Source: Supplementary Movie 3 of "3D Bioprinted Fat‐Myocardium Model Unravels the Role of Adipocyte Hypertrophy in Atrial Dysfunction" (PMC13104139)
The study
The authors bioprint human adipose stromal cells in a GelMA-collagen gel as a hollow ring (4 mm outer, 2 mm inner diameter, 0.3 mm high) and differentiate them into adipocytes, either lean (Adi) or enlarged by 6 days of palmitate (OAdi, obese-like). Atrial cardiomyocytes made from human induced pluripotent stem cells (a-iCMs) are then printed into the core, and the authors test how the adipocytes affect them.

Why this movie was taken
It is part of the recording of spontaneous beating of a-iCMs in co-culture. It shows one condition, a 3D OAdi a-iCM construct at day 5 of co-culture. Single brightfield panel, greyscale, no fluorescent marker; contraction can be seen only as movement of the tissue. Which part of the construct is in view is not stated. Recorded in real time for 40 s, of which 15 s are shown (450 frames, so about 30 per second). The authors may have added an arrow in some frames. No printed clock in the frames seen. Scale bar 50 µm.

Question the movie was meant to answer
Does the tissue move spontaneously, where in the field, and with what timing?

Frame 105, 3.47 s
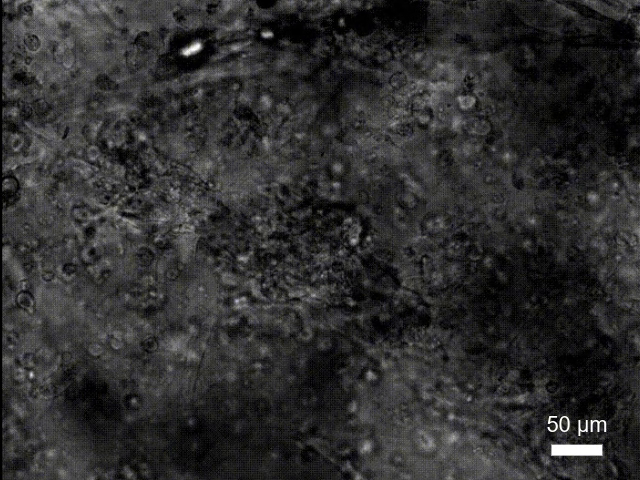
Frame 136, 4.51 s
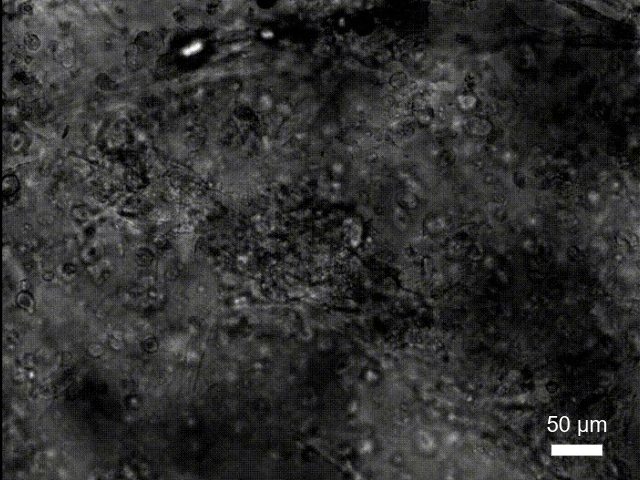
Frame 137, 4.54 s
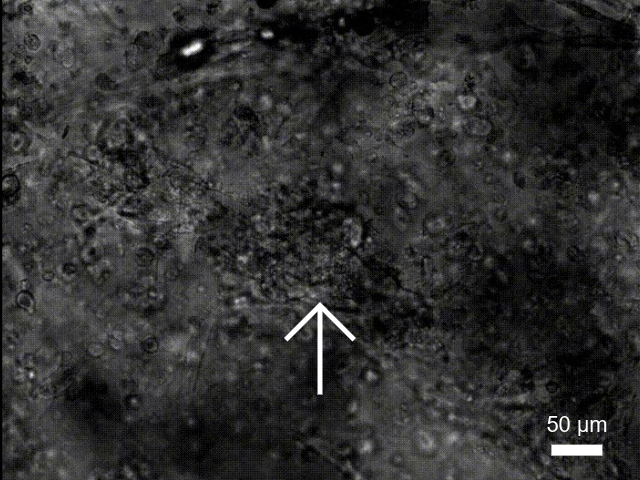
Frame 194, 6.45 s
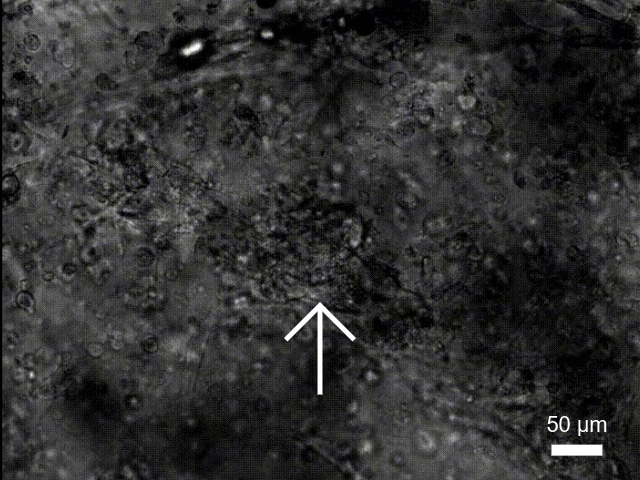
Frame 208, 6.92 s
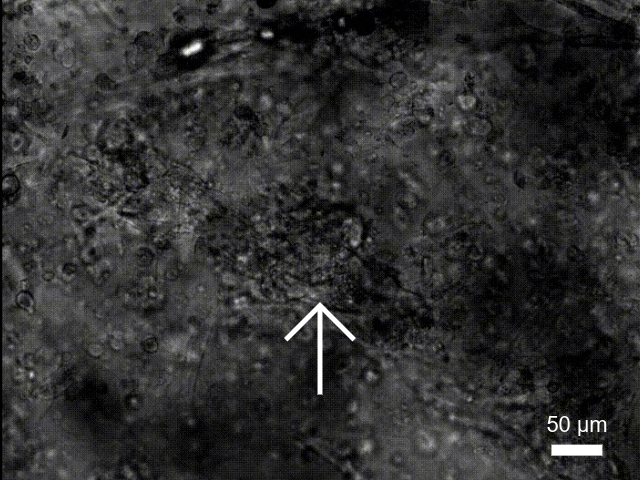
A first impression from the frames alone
The pause equals two normal cycles and the rhythm resumes in phase. Seen: onsets near 1.47, 3.41, 7.32 and 9.25 s give intervals of about 1.9, 3.9 and 1.9 s. The authors mark the skip, but not that the gap is close to exactly twice the base cycle, with no slowing before it and no gradual warm-up after it. Established: in cardiac rhythm analysis, a pause of twice the cycle suggests that a pacemaker kept firing while one impulse failed to exit (or to trigger calcium release), whereas a pacemaker that stopped and reset can resume at any phase. Inference: a small, hidden pacemaking group may have kept time inside the construct while its coupling to the muscle load failed once. One gap can match by chance, and the later 2.2 s interval shows that the clock is not perfectly regular.

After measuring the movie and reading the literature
Small cluster beats on during the skipped beat
In one film of printed human heart-and-fat tissue, the main muscle skipped one beat, but a small group at the left edge of the picture, which usually moves just before the main muscle, contracted by itself during that skip, so the beat seems to have started and failed to spread.

The movie shows one printed atrial muscle construct beside enlarged fat cells, with one skipped beat. The first reader saw that the gap equals two cycles and guessed that a hidden pacemaker kept firing. The gap is confirmed. The guess is partly supported: activity did occur during the skip, in view, but its electrical nature and origin are untested.

The main mass contracts at 1.42, 3.39, 7.29, 9.24, 11.11 and 13.33 s. The 3.90 s gap is 1.99 times its neighbours, whatever threshold is used. With one gap and ordinary intervals of 1.87-2.22 s, the ratio proves little.

The stronger evidence is at the left edge. A group there contracts in 7 of 7 cycles; the main mass follows in 6 of 7. In the missed cycle the group contracts alone at 5.12 s, by about 1 px in each direction, while the main aggregate and background stay still. The movement starts before the keyframe-like change at 5.28 s and reverses smoothly, so compression does not explain it. A stopped pacemaker predicts no such beat. The beat was early: the double gap is a short cycle (1.81 s) plus a long one (2.12 s), so the clock is not even.

At the six shared beats the left strip leads by 35-183 ms. With a stricter threshold only 4 of 6 leads exceed one frame, and one nearby tile lags at two beats. The lead is therefore usual but not secure at every beat.

The blocked beat came soonest after the last main beat (1.73 s; chance 1 in 6). But two others at 1.77 s conducted with quite different delays, and among conducted beats the trend is not significant (p = 0.067). Failed recovery is a suggestion. It is not a Wenckebach run. A third group at bottom right beats every 3.6-4.1 s, apart from both.

Limits: motion is not voltage; the left group touches the border and may relay an unseen source; loosely coupled oscillators remain possible. Neither other measured movie repeats it: Movie 1 has no skip, its OAdi panel included, and Movie 4's gaps are not all whole multiples. Nothing here ties the event to fat or to connexin43.

The paper reports the skip and interval variability and suggests connexin43 loss may contribute; the parts I read or viewed do not describe the lone beat, delay or third group. Intermittent coupling is known between engineered tissue and host heart. This is a new case of a known kind, seen once. The unshown 25 s, or voltage imaging from the left edge to the centre, would test it.

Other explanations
1. Pacemaker arrest with no activity at the missed time: contradicted in the one pause, since the left group contracts at 5.12 s with the main mass still. About 0.03.
2. Two oscillators of similar period, loosely coupled, left not driving main: for, variable lead (35-183 ms), near-zero leads at 2 of 6 beats with a higher threshold, and a third group that is dissociated. Against, main never precedes left by more than 2 ms in the strip measure, and the two follow each other through irregular intervals (left 1.95, 2.24; main 1.87, 2.22 s). About 0.12.
3. Off-field source reaching the left group 7 of 7 times and the main mass 6 of 7: not excluded; still failed spread. About 0.35, counted inside the main explanation.
4. Excitation arrived but calcium release or contraction failed across the main mass: cannot be separated without voltage or calcium. About 0.08.
5. Left motion is passive pull from tissue beyond the border: possible, since displacement peaks at the border; it moves the active group off-screen, and something still beat in the skip.
6. Codec or drift: background shift 0.00 px; motion starts before the keyframe-like change at 5.28 s and reverses smoothly. About 0.02.
7. Chance match to 2x: the ratio alone is weak and is not used as proof.

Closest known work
Nearest, opened at matched passages: PMC12477673. Engineered heart tissues placed on rabbit heart couple intermittently, delays about 89 ms, ratios 2:1 to 4:1, one Wenckebach-like case. Same: two beating masses, variable delay, coupling that fails at times. Differs: graft against host, no functional gap junctions found, field effect proposed. Left as new: one failed beat seen inside a fat-myocardium co-culture with the leading group beating on.
PMC12900431, opened at matched passages: hiPSC-CM spheroid phase resetting and a parasystole model with refractory block. Same: competing pacemakers and blocked beats; differs: stimulated spheroids and model, no failed spread imaged in a construct in those passages.
Search openings only, not opened: PMC12905712 (sinoatrial exit block in a patient); PMC4325882 (fat and fibrosis insulating the sinoatrial node); PMC11592320 (adipocyte medium and hiPSC-CM electrophysiology); PMC8178324 (synchronisation in cardiomyocyte clusters).

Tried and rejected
Contraction of the main mass in the pause: none beyond slow relaxation. Progressive (Wenckebach) lengthening: not seen; the longest delay (183 ms) came two cycles after the block. Whole-multiple gaps in Movie 4: not consistent. An earlier blocked beat before the clip: a left-edge displacement of 0.14 of an event at time 0 (quiet sd 0.016, control area 0.05) with the main mass at rest; overlaps codec start-up, not claimed. Bottom-right group as cause of the skip: fires about 1 s after the lone left beat, no fixed delay. Tile onset map of the pause at a low threshold: noise-ridden, not used.

